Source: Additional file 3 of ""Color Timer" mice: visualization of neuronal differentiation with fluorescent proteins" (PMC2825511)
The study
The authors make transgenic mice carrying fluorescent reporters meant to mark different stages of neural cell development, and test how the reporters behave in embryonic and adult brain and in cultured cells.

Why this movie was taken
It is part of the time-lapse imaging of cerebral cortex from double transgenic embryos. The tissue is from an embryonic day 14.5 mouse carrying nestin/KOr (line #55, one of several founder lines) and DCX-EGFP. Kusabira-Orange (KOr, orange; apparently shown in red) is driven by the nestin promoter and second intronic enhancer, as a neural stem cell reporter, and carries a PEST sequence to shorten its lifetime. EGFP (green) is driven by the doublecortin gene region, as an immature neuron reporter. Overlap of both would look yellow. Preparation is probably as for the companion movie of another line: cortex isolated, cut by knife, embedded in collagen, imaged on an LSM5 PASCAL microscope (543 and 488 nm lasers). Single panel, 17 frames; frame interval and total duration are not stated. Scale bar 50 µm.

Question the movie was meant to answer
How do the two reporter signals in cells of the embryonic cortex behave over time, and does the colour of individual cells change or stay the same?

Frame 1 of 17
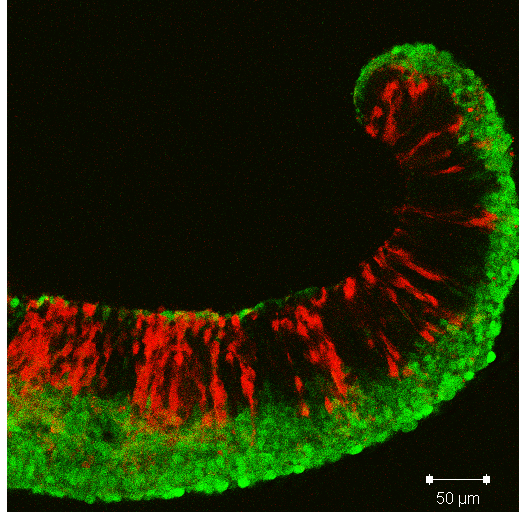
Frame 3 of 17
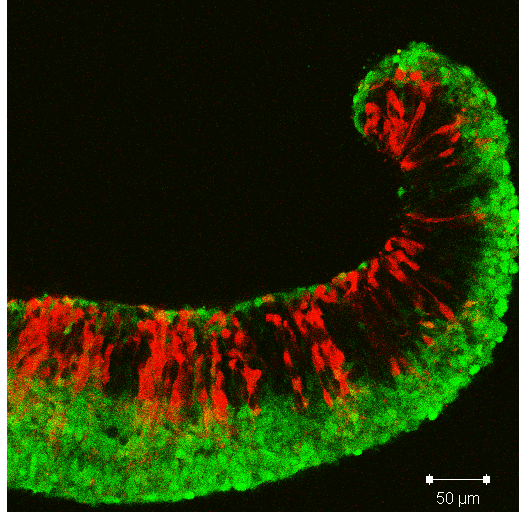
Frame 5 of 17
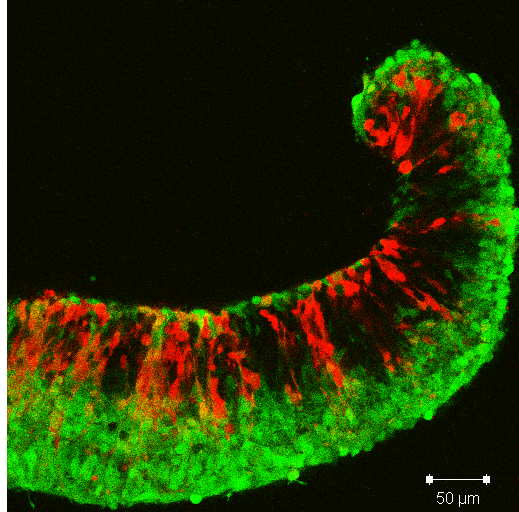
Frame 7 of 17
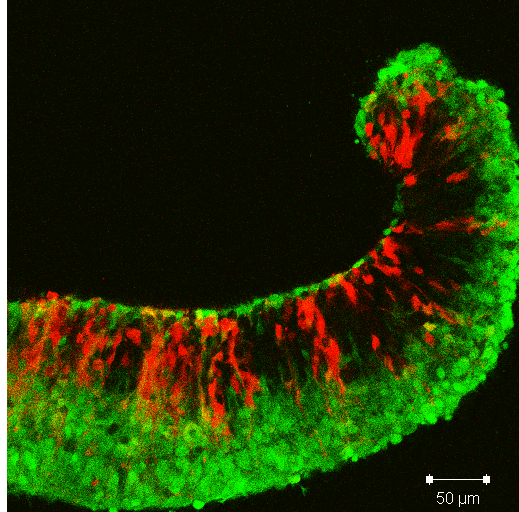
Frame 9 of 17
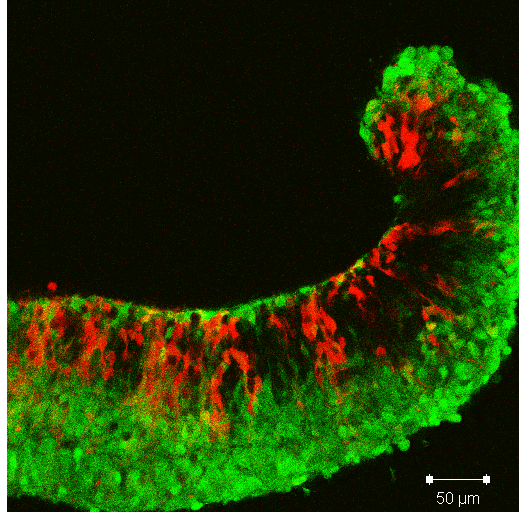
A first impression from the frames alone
Adjacent cells with different reporter histories: one adds DCX-EGFP while its neighbour stays KOr-rich. The notes measure one soma going from about a quarter to half EGFP between frames 2 and 7 while it stays KOr-positive. The soma next to it stays KOr-rich. The mixed cell then keeps both reporters until frame 10, with no visible KOr-free stage. The contrast within one small area argues against general brightening. A possible reading is a pair of siblings or co-migrants in which only one has started the DCX programme, with KOr outlasting DCX onset despite its PEST tag. Common origin is a guess, because no division producing the pair is seen. Dimming in frames 5 and 6 leaves some doubt about identity.

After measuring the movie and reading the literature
One cell turns yellow beside an orange neighbour
In a slice of embryonic mouse cortex, one orange cell body gains the green young-neuron signal while an orange cell about 10 micrometres away stays mostly orange; this single pair shows the colour change the mice were built to show and does not tell us whether the two cells are related.

What cannot be tested. Whether the two cells are siblings, and whether EGFP gain marks DCX onset in exactly this cell, needs z-stacks, lineage tracing and staining. None exists for this movie. The finding is one pair in one movie.

What is seen. At the neuronal border of the bend, a KOr-positive soma goes from an EGFP fraction of 0.25 (frame 2) to 0.50 (frame 7) and 0.52 (frame 10). Green triples and red ends where it began (174, then 177 and 168). A KOr-rich soma roughly 8-13 µm away stays at 0.10-0.31, with green below its surroundings in 9 of 9 frames. Red and green shapes agree in the mixed soma in frames 3-9, less so in frames 2 and 10, and disagree in the neighbour. Brightening, crosstalk and drift do not explain this.

What weakens it. Both somas dim in frames 5-6, and the neighbour's EGFP fraction rises then too. Apical KOr in the same bend does not dim, so the plane probably moved locally. The rise had begun in frames 2-4, which favours one cell, but I infer rather than show continuity. At frame 11 the pair is lost.

How typical is it? In an automated survey that finds the known cell in 9 of 9 frames, 18 of 142 KOr-dominant tracks gain at least 0.2 in EGFP fraction and 95 gain less than 0.1. Links were not hand-checked. Mixed somas have a KOr-rich neighbour in 66 of 489 detections, against 108 expected by shuffling. Contrasting neighbours are thus under-represented, which speaks against treating this pair as a model for the tissue. The share of mixed somas rises to 24% in frame 6 and falls to 6% in frame 17, so there is no steady progression.

What it most likely means. Unsynchronised differentiation, about 0.65; a focus change or replacement, about 0.23. The authors' arrowed cell in Additional file 2 also gains green, 0.21 to 0.56, but its KOr halves. KOr retention here therefore is not a measurement of PEST turnover.

What is known. The paper uses this movie to show yellow cells and the orange-to-green change; no figure plots it. Sisters with different neuronal-reporter onset were filmed after witnessed divisions in PMC2398773. What is left as new is one undocumented pair.

Verdict. A real contrast, ordinary in kind, with no support for the lineage reading.

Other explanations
1. Focus change or replacement by another, already-yellow cell (about 0.23). For: both somas dim together in frames 5-6, layout changes at frame 11, and tissue layout shifts between frames. Against: fraction rises 0.25 to 0.40 in frames 2-4 with steady red, before the dimming.
2. A green neuron over or under the KOr cell (about 0.10). For: no z-stack, weak R/G correlation in frames 2 and 10. Against: correlation 0.63-0.83 in frames 3-9.
3. General brightening, crosstalk or scaling (about 0.02). Against: neighbour below its ring in 9 of 9 frames; low green (5th percentile 15-20) in bright KOr areas.
Overlapping with the best reading, not exclusive: siblings of which only one started DCX (about 0.04). For: distance only, 1 pair. Against: no division seen; line #55 KOr is scattered and clustered; contrasting neighbours are under-represented.
KOr kept for 9 frames is not evidence for slow PEST turnover, since frame interval and ongoing KOr synthesis are unknown.

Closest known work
PMC2825511 (opened, source): same colour change and yellow cells, same movie; the neighbour contrast is not mentioned.
PMC2398773 (opened, passages), nearest: two-photon Tis21-nucGFP/Tubb3-mGFP slices. After witnessed divisions, sisters begin the neuronal reporter at different times (24 versus 72 min, Fig. 4A) or only one is seen to express it. Same: close cells differing in neuronal-reporter onset. Differs: E10.5-12.5, other reporters, lineage observed.
PMC9481873 (opened, passages): occasional red-to-green transition of single human NGN2-TagRFP/TUBB3-EGFP cells. Same kind of two-colour hand-over; differs in genes, species and culture.
PMC8313239 (opened): no match for Dcx; not used.
What is left as new: only the description of this one nestin/KOr - DCX-EGFP pair.

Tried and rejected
General brightening, crosstalk, drift (one 2.3 px shift) and repeated frames in the main movie: rejected. Additional file 2 frames 1 and 2 are identical.
My first survey used strict detection and showed mixed share rising from 2% to 8-10% and then falling to 1% by frame 17; I had read only the rise. The looser survey, which does detect the known mixed soma in 9 of 9 frames, shows the same rise and fall. The claim that yellow cells simply become more common is withdrawn.
In a check none of 51 long tracks gained more than 0.25, so gains like this (0.25 to about 0.5) are at the upper end. Automated links were not hand-checked and can swap cells.
I had also said the Additional file 2 cell behaves the same; its KOr halves, so that is withdrawn.
Following the pair after frame 10 failed. No division producing the pair was seen in frames 1-2. Searches found no other report of this reporter pair.

